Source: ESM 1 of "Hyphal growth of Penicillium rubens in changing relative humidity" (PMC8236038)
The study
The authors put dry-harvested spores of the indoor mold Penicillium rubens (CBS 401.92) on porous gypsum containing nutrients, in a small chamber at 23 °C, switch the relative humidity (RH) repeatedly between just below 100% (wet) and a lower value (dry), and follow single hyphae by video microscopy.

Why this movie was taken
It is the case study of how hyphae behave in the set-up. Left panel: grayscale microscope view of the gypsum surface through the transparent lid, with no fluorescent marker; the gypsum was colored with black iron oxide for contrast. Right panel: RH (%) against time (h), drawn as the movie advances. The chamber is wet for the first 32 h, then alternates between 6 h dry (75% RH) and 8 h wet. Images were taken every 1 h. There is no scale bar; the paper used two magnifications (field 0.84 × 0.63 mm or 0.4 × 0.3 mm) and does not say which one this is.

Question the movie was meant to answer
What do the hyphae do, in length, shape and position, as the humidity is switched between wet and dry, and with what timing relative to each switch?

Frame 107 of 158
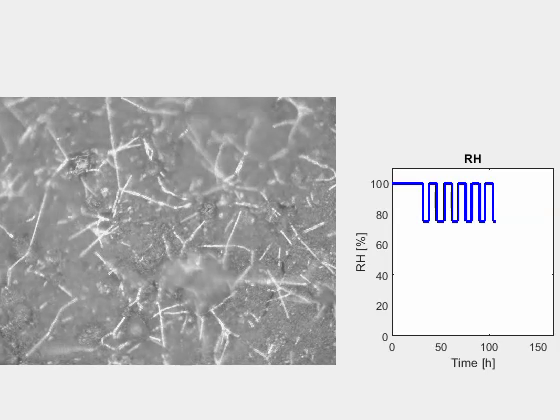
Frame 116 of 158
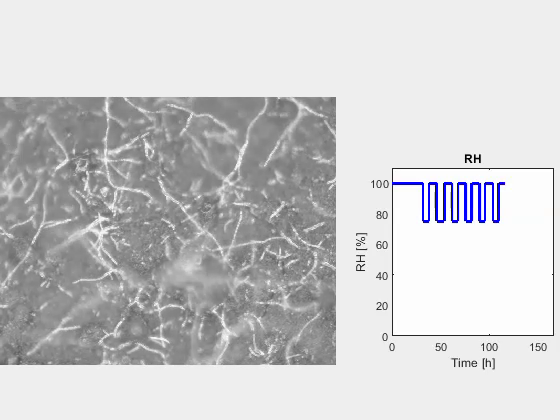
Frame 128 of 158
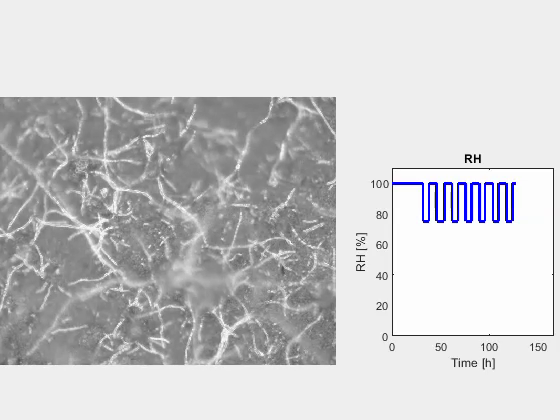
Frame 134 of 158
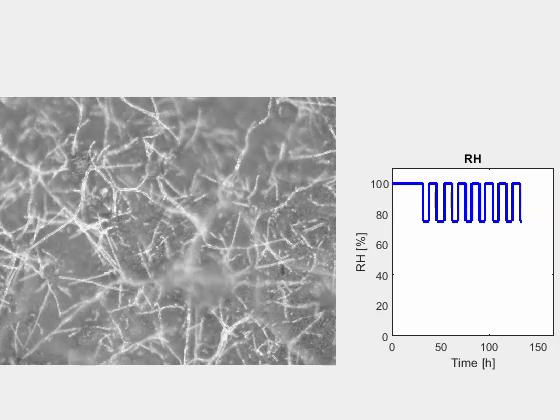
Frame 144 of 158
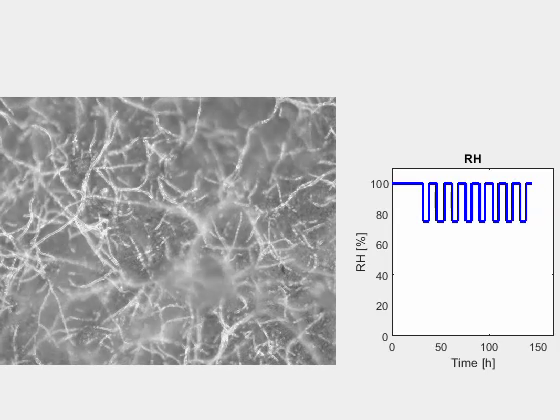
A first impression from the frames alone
A hypha that has stopped growing still straightens on drying and curves again on rewetting, in two successive cycles. Seen: this side hypha extended until about 115 h and then stopped. It is curved at frames 116-117 (wet), straight at frame 122 (dry), curved at 126-131 (wet), straight at 134-135 (dry) and curved again at 140 (wet), with no later extension followed. Inference: the shape cycle is separate from tip growth and may be passive (wall swelling and shrinking, or tension between fixed points), so recovery of shape is not evidence of viability. The return to a similar curve suggests the wet shape is stored in the wall or set by its attachments. Alternative: an aerial hypha tilting through the focal plane.

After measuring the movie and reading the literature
A stopped mold filament straightens dry, recurves wet
One mold filament whose tip had nearly stopped growing became straight within one to two hours of the air drying and, after rewetting, took back almost the same S-shaped curve without lasting growth; in the next cycle it straightened again but then came to lie against a neighbor, so it did not regain its own shape.

What could not be tested comes first. There are no killed hyphae, no depth stacks and no second movie, so cause and viability are open; the length test I could run was inconclusive.

What is seen: a side hypha grew fast into an open gap, slowed sharply at frame 116 while the air was still wet, crept about two pixels more, and made no lasting advance after the next drying and rewetting. Its S-curve was mostly gone in the first dry frame and the hypha was straight for five frames. One to two frames after wet air returned the curve was back, with a shape correlation of about 1.0. Focus, repeated frames and drift do not explain it, although the field wanders by up to about 1.3 pixels over this time.

The second cycle in the first reader's account needs correcting. The hypha straightened again, but another had grown across it, and after rewetting the two lay side by side. The curve at frame 140 belongs to that pair. So for this hypha there are two straightenings in two dry spells and one recovery in two rewettings.

Is it general? In an automatic sample over three dry spells, 14 of 23 hypha-events became clearly straighter when dry, against 3 of 23 in sham comparisons within one phase and 2 of 23 that bent more. Thirteen of the 14 recurved, 7 of them to nearly the same shape. The effect was strong in two spells and weak in the third, when only 2 of 9 straightened; most sampled pieces are almost straight, so this is modest evidence. Of two hand-picked hyphae, one recovered its bend twice and one took a different curve.

Water-driven reversible deformation is very likely. That the hypha shortens between two attachments is plausible but not shown: my fixed measuring window holds the ends apart by design, and the base-to-tip length is too uncertain. Unbending or a pull from the network remain. A tip that has stopped is not a dead hypha, so 'passive' and 'no evidence of viability' stay untested; only the uncoupling from growth at that tip is seen, once.

The source paper already states that hyphae shrink, shift and regain their former position before regrowth, and shows a growing example; its other figures opened give times and counts. The earlier study of this mold reports sudden displacement and tips that mostly do not resume. What is left is a measured straightening, its counts, and one hypha that recovered its curve without regrowing.

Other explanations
1. Unbending without shortening (loss of turgor-driven wall curvature). For: arc length does not clearly fall. Against: the expected outward tip shift of about 1 px is within tip error. About 20%.
2. Network or base strand pulls A taut. For: neighboring strands shift on drying; many hyphae straighten together. Against: no base shift has been measured. About 15%.
3. Tilt or rotation of an aerial curve. For: one focal plane, depth of focus 0.07-0.1 mm, slight dimming when dry. Against: an S would have to turn edge-on and return with correlation about 1.0; steady width and focus. About 10%.
4. Capillary or adhesive contact. For the second rewetting it fits the pairing of A and B (n = 1, contact could be projection). For the first cycle about 4%.
5. Drift, refocus or tracing error: the tracer did fail at f134-139 and was replaced; the straight line at f120-124 is visible by eye. About 1%.

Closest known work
Nearest: PMC8236038 (source, opened): reversible shrinkage and return of position in growing hyphae of this same experiment. Left as new: the shape measure, the event counts, and one hypha that recovers its curve without regrowth.
PMC4835577 (van Laarhoven 2016, opened): same fungus on gypsum; hyphae stop and are suddenly displaced within 1 h of drying, stopped tips mostly do not resume, and shrinking and curling on agar is cited. The passages read do not report recovery of shape; curling is the opposite of straightening.
PMC4988216 (opened by keyword): survival after drying; no hyphal shape in the passages returned.
PMC13558639 (keyword search gave no match): humidity-responsive mycelium material, abstract only.
PMC12536064 and PMC11563782: abstracts only (lichen desiccation; hyphal bending stiffness).

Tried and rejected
Dropped from the earlier version: 'about 2% shorter at constant chord' as shown fact (the fixed window builds in the chord; a check is inconclusive), and an anchored tip as shown.
Whole-image curvature: 0.0391, 0.0334, 0.0397 for wet, dry, wet but 0.0403 at the next drying, so no consistent effect.
Wide tracker at f134-139 and automatic tracker for A at f131-143 jumped to B. Hypha F was unstable and unused. The short-rod control is quiet only to f128 and is too short to show bending. No micrometers, as magnification is unstated. Universality rejected (2 of 9 at the third drying). Ten literature searches found no report of this in titles and abstracts; closed papers such as Park 1982 were not read.

